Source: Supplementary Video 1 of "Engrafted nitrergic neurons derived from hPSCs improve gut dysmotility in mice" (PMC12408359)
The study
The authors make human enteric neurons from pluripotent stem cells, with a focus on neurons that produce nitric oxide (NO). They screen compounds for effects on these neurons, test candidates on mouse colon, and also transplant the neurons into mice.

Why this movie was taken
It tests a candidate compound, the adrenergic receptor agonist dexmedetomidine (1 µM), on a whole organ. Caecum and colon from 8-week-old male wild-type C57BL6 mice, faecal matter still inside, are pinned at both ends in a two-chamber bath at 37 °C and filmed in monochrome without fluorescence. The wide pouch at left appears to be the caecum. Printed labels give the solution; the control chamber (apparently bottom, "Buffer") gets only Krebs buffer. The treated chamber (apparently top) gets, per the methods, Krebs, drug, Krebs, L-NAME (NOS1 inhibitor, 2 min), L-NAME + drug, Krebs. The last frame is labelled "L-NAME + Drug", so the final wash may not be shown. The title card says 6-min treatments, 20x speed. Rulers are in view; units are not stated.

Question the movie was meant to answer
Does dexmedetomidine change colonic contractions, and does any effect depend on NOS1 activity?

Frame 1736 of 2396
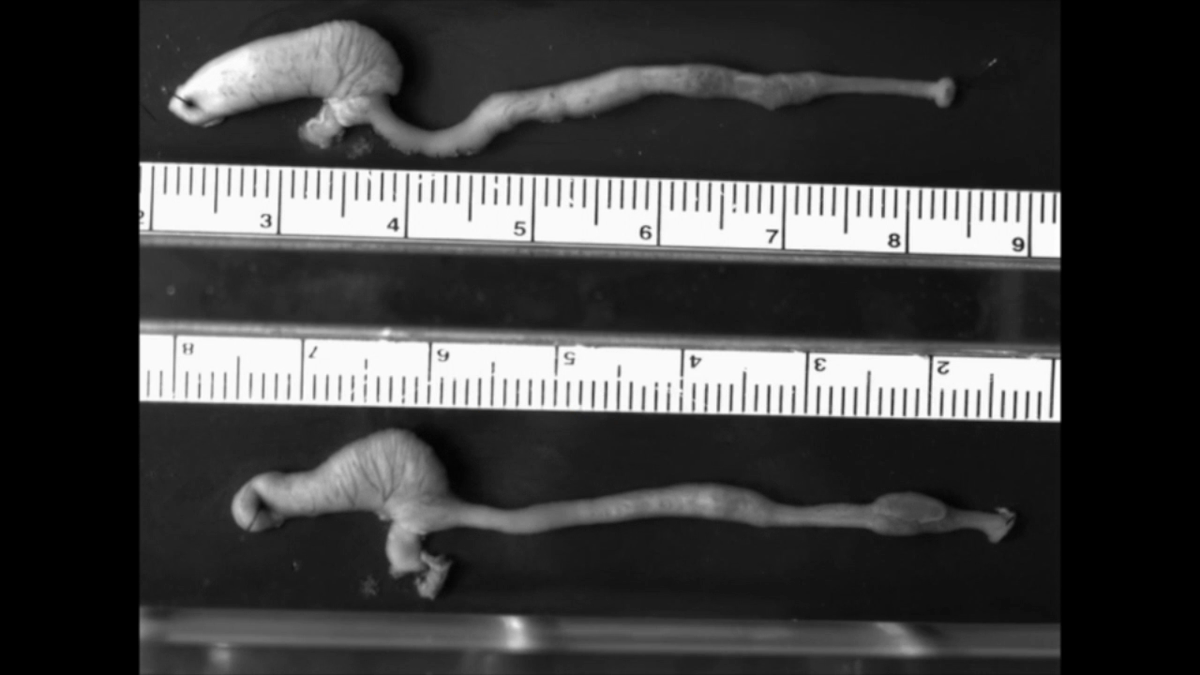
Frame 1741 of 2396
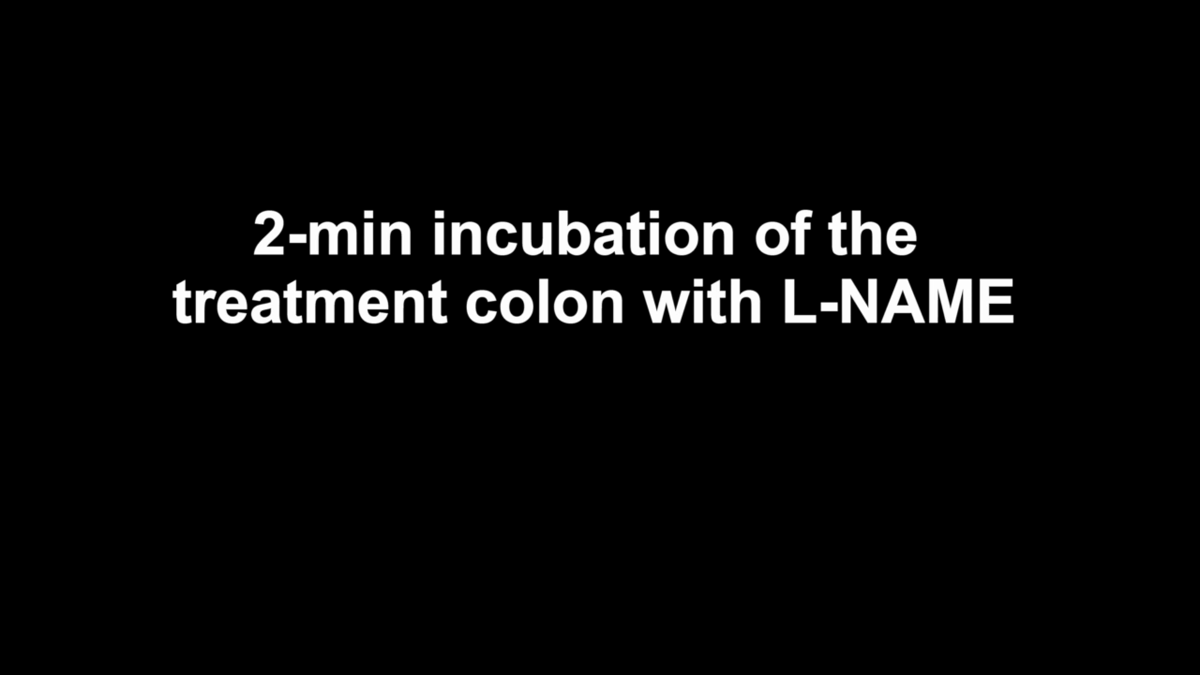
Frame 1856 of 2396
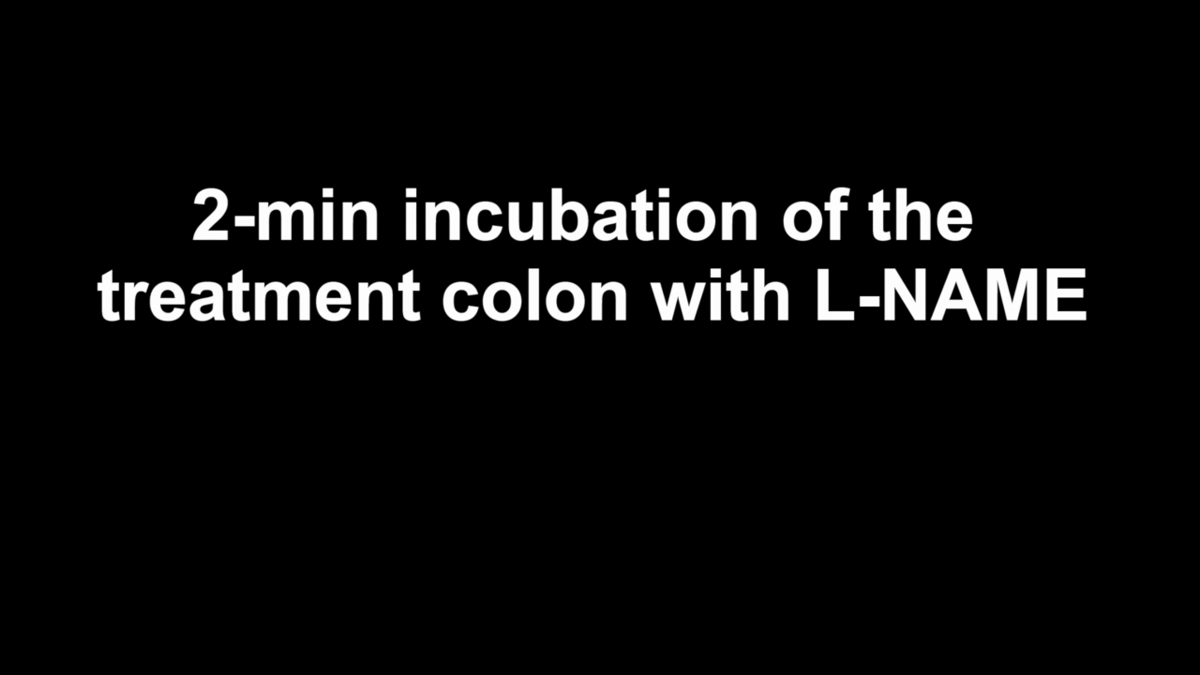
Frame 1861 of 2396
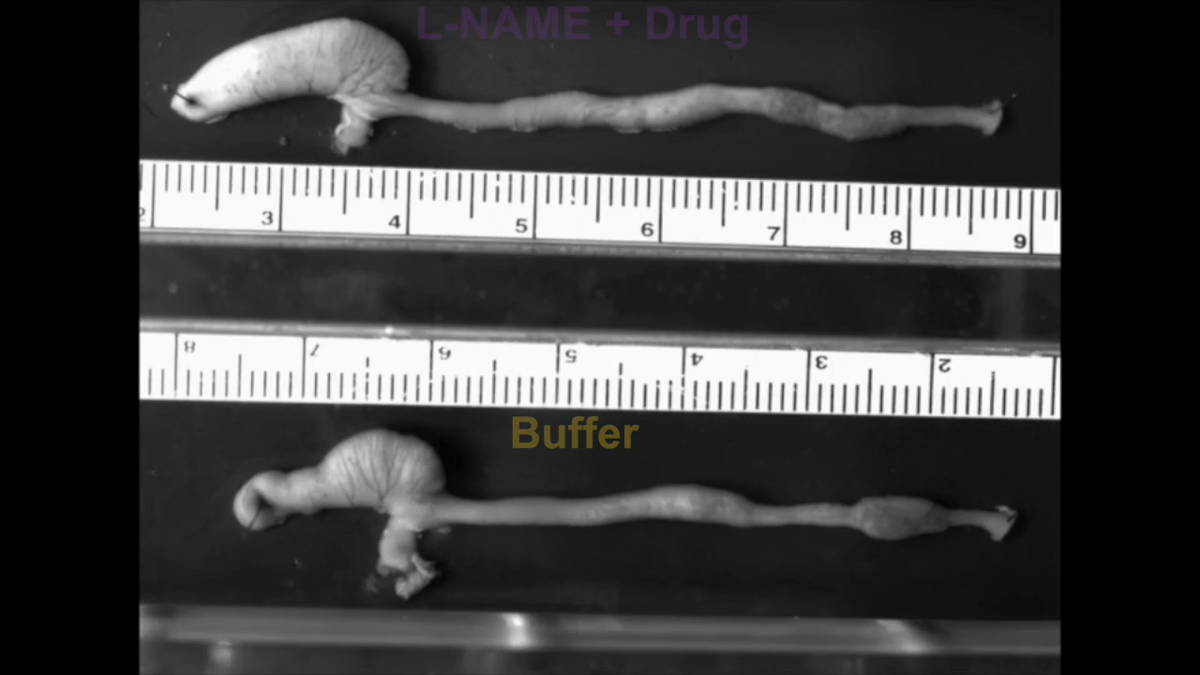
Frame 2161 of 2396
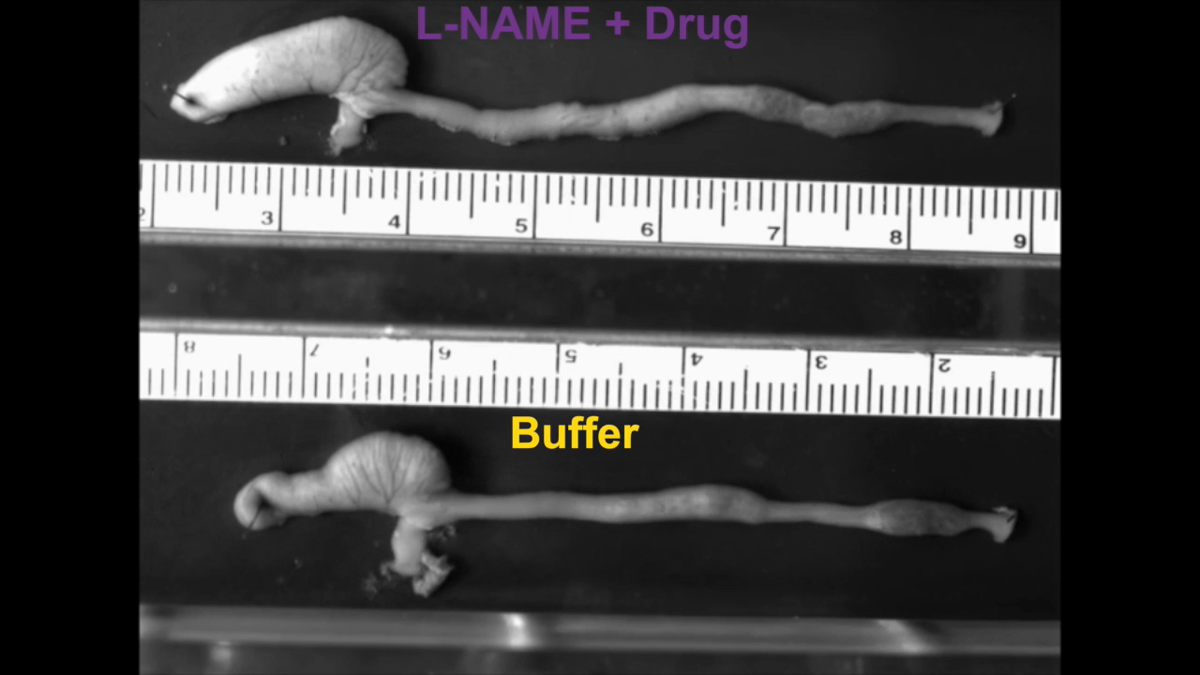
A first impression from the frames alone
Bows come almost twice as often early in L-NAME + drug, although the overall conclusion says the rhythm was unchanged. The notes count about eight bows in this interval, one every 25-30 s and each lasting about 10 s, against 45-50 s cycles at baseline, in drug and in wash. The intervals then spread to 25-45 s by frame 2396. The later statement that frequency stayed close to drug alone hides this early speeding. Established knowledge cited in the notes: NOS block makes motor complexes in mouse colon more frequent, most strongly soon after addition. Inference: this may be the clearest sign in the movie that L-NAME acted, namely loss of nitrergic restraint expressed as a higher rate rather than sustained tone. Re-pinning, which can itself trigger contractions, and a change in which events were counted as bows are competing explanations.

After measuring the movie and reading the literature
Gut beats no faster after nitric oxide block
In this one treated mouse colon, bows do come about every 27 seconds early after nitric oxide synthesis is blocked, but by one uniform rule they are about as frequent in the drug and wash periods and more frequent at baseline, so the apparent doubling most likely comes from counting weak bows in one period and only strong ones in the others.

The tests that would settle cause (L-NAME alone, re-pinning alone, replicate colons) are not in any movie. What follows concerns one treated colon.

The first reader saw about eight bows of the proximal colon in the first 200 s of L-NAME + drug, one every 25-30 s, and read this as nearly a doubling of a 45-50 s rhythm through loss of nitric oxide restraint. The count holds: 8 events, median interval 27 s. The comparison does not. The same detector gives 27 s in the same window of drug alone, 24 s in wash and 13 s in baseline. Over five signals and seven thresholds, L-NAME exceeds both drug and wash in 6 of 35 comparisons, at most 8 against 5, and never doubles them; proximal sag exceeds both in 0 of 7. Large proximal bows number eight in each of the four periods. This largely meets the finding's own refutation test.

Some measurements favour the reader. Mid-colon displacement has a dominant period of 27 s in L-NAME and 43-52 s elsewhere, and relative thresholds give 8 against 4 and 5. The reason appears to be event size. Weak jumps make up 4 of 12 events in drug and 6 of 13 in wash, and most still bow the proximal colon; three of these ten were viewed and each shows a bow. Someone who counts only strong events gets about 50 s. Strong and weak events alternate significantly in wash and baseline, not significantly in drug, and not at all in L-NAME, where sizes are most even.

Why sizes evened out is untested. The proximal neck stayed in place while the distal tip moved 47 px, so the pinned colon was about 9% longer and its tip then hardly moved. Tighter re-pinning is my inference. L-NAME or time could contribute, and the untreated colon changed partly in the same way.

The paper plots motor complex intervals for this condition: mostly longer, not shorter, in L-NAME + drug, with slow waves reported unaffected. That NOS block speeds motor complexes in mouse colon, most strongly just after addition, is already published (also 29, 30), at periods of minutes. The movie neither shows nor contradicts it, and a modest rise cannot be excluded with so few events. The other movies cannot test it.

Conclusion: most likely a counting artefact in one re-pinned organ, useful only as a warning that bow counts here depend on threshold.

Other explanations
1. L-NAME truly speeds motor complexes (about 7%). For: established pharmacology; up to 8 vs 5 events at 12 px; mid-colon dominant period 27 s. Against: 29 of 35 comparisons show no excess over both drug and wash; proximal sag 0 of 7; proximal and distal dominant periods unchanged; baseline faster. A rise much smaller than twofold cannot be excluded with 7-9 events per window.

2. Re-pinning transiently triggers contractions (about 5%). For: the colon was lengthened about 9%; a few small proximal movements in the first 35 s. Against: rate is steady from 30 to 240 s; drug also begins with short intervals (13, 19 s). Re-pinning alone was not filmed.

3. L-NAME evens out event size without changing rate (about 6%). For: lowest size spread, no alternation. Against: confounded with re-pinning; the untreated colon's mid-segment displacement also falls (SD 12.2 to 8.4 px) and its first-half dominant period drops to 26 s in the same interval.

4. Camera or registration artefact (under 2%). Ruler stable to 0.3 px.

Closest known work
Nearest: PMC11937701 (opened by keyword passages). L-NNA raises motor complex frequency in mouse colon, most strongly just after perfusion (205 to 121 s). This is the first reader's inference, already in print; differs in inhibitor, no alpha-2 agonist, and periods of minutes. The movie does not show it. Nothing is left as new.

PMC3796268 (opened by keyword passages): L-NA shortens intervals in wild-type colon, 261 to 122 s.
PMC8511480 (opened by keyword passages): NOS block increases motor complexes on video maps; stated for males, found in proestrus females.
PMC6416298 (opened by keyword passages): L-NNA enhances proximal colon contractions by frequency or tone.
PMC4021129 (search result only): unavoidable stimuli in preparing the colon matter for motor complexes; relevant to pinning.

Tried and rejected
Segmentation with one Otsu threshold and drift by phase correlation on ruler ticks failed; replaced by column-background thresholding and ruler-edge tracking.
Tracking of the lower proximal profile gave outliers at strong contractions and was not used; isolated outliers elsewhere were median-filtered.
Relative thresholds support the reader in mid displacement (L-NAME 8, drug 4, wash 5) and reverse it in proximal sag (5, 7, 7), so I used a full absolute threshold scan.
Vertical mid-colon movement nearly vanishes in L-NAME (1, against 7 in drug and 5 in wash, at 8 px, first 200 s); this goes with reduced movement and was not used as evidence of a slower rate.
My first wording, that strong and weak jumps alternate in both drug and wash, was narrowed: the drug test is not significant.

